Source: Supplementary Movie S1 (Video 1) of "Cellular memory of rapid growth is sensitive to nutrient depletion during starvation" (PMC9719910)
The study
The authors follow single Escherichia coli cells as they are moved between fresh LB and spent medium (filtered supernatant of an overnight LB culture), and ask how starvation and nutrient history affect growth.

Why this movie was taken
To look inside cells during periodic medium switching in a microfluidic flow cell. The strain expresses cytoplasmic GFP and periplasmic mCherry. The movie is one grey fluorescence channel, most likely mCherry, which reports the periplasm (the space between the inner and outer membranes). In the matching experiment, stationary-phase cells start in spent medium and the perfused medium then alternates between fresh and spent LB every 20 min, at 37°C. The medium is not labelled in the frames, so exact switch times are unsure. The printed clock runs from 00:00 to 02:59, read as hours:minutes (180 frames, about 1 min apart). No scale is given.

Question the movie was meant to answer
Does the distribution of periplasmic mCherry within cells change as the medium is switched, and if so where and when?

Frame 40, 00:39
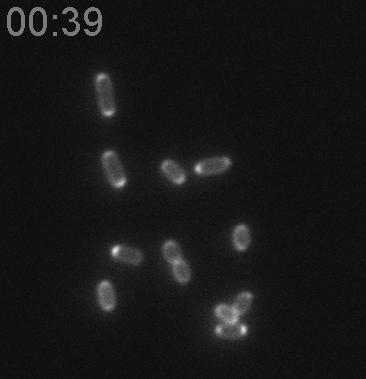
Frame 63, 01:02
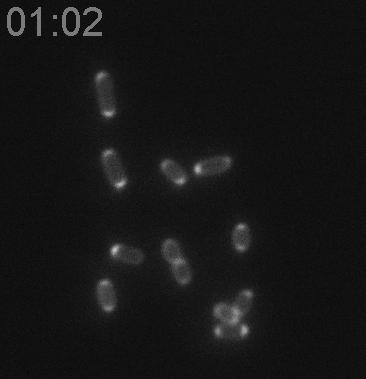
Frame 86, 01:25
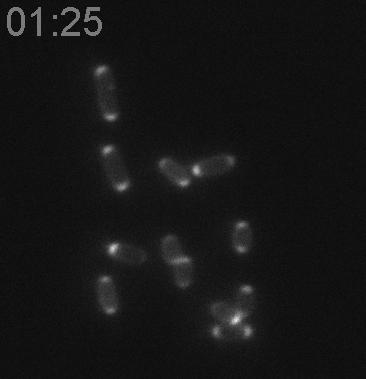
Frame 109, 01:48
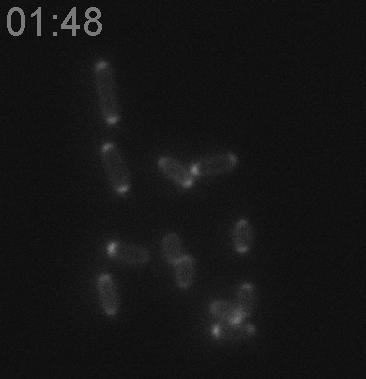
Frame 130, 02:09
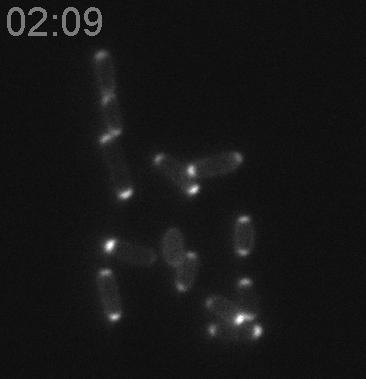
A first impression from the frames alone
Segregation deepens with each spent period until side-wall signal almost disappears. Seen: in the first open phase cell bodies stay clearly visible between caps; by 02:18 the rod at the lower end of the upper chain and the single-capped rod have nearly dark bodies beside very bright caps. Bleaching dims bodies and caps alike, so it cannot alone raise cap-to-body contrast. Inference: cells that have grown more may retract further, for example because their walls are longer, their cytoplasm is less dense, or they have lost stationary-phase protection. This would be a history-dependent response, directly relevant to the study.

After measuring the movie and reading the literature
Third starvation pulse empties some cells' side walls
In one field of six trackable bacteria, the red protein between the two membranes shifted from side walls to cell tips more strongly in the third return to starvation than in the second in five cells, and left the side walls nearly dark in two, but it did not deepen with every pulse and the cause is untested.

The movie shows periplasmic mCherry gathering at the tips when medium goes from fresh to spent and spreading again on return. The paper reports this and reads it as water leaving the cytoplasm. The question was whether it deepens with each spent period, and whether growth history is the reason.

What the claim would need cannot all be tested here: inner-membrane retraction in GFP, a varied fresh period, and a bleaching control are missing. The one available test, elongation against depth, was inconclusive (cycle 3 rho -0.77, p=0.07, n=6; nothing in cycle 2).

It does not deepen with each pulse. The second was deeper than the first in 0 of 6 cells. As a share of each cell's total fluorescence, compared with the fresh period just before, the body keeps a median 0.74, 0.79 and 0.51 over the three pulses; the third is deeper than the second in 5 of 6 cells (p=0.06). That holds for different body windows, backgrounds and axis errors, but not without dividing by total signal, where the third is deeper than the second in only 3 of 6 and than the first in 2 of 6. Bleaching in the first cycle and brightening in the third distort that version, so the general deepening is probable, not shown. It is also a late effect: in the first part of the windows the three pulses are alike.

The striking images are real but cover two cells. B falls from 10.8 to 3.3 and E from 11.3 to 5.3 net body signal while their total signal rises, and both begin to recover once fresh medium returns. A halo control shows little side-wall signal left in B, and neighbours in the same frame remain visible, so focus is unlikely. Two other cells, D and G, gain absolute body signal.

Growth history is plausible: the paper's growth rates rise pulse by pulse, and D and G elongated least before the third pulse. But B, with the deepest loss, did not elongate most, E's length is unreliable, and length, light dose, pulse number and medium exchange are not separated.

All five figures and the supplement were opened. The paper plots one window and does not compare pulses or cells. State-dependent volume loss is known for sucrose shock (PMC3325977); the closest starvation paper could not be opened. What remains new is a modest comparison between pulses and cells in one field.

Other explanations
1. Measurement effects: about 0.9 that they contribute, about 0.3 that they explain everything beyond B and E. For: the cycle-3 advantage depends on dividing by total signal; bodies dilute and bleach while old polar signal persists; total signal steps at switches and rises through the third window, probably a medium effect plus maturing mCherry (inference). Against: B and E lose absolute body signal while brightening, and result is stable to window and background choices.
2. Focus or tilt, about 0.05. Against: neighbours stay visible at frame 139; body returns by 148.
3. Cell length or cell-cycle stage, about 0.4 that it matters. For: B is long and constricts soon after. Against: length rho -0.6, p=0.2 in cycle 3; +0.77, p=0.07, the opposite sign, in cycle 2.
4. Different medium exchange in the third pulse, about 0.2. Not excluded: loss in B begins only after about frame 128, and early-window depth equals earlier cycles.
5. Cumulative light damage, about 0.15. Not excluded; field resumes growth after 145.

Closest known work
Nearest opened: PMC9719910 (source, text and all figures): same movie, reversible polar accumulation and shrinkage. Left as new: only the comparison across pulses and the difference between cells.
PMC3325977 (passages opened): sucrose shock separates the inner membrane mainly at the poles, and the size of volume reduction appeared to depend on growth phase and medium osmolarity. Same kind of state dependence; differs in being one strong osmotic shock.
PMC9728487 (passages opened): discusses plasmolysis in starvation and outer-membrane support; no repeated pulses.
PMC8214708 (Shi 2021; tried, not open) and PMC4801249 (Sutterlin 2016; tried, not open): known only through the source's summary that starvation shrinks the cytoplasm. Either could already report growth-history or cell-to-cell differences.

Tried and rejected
Bright-pixel and concentration indices for the whole field: dominated by bleaching and brightness steps. Raw cap/body ratio alone: drifts in fresh medium in B, D and E. Body signal without normalisation: does not show general deepening, kept as evidence against. Fourth spent period: total area rose from about 21,000 to 25,400 px over frames 161-177 without cap brightening, so the medium probably stayed fresh; not usable. A (followed only to frame 99; cycle 2 also not deeper, 0.71 then 0.79), pair F and the touching cluster: left out of the three-cycle count.

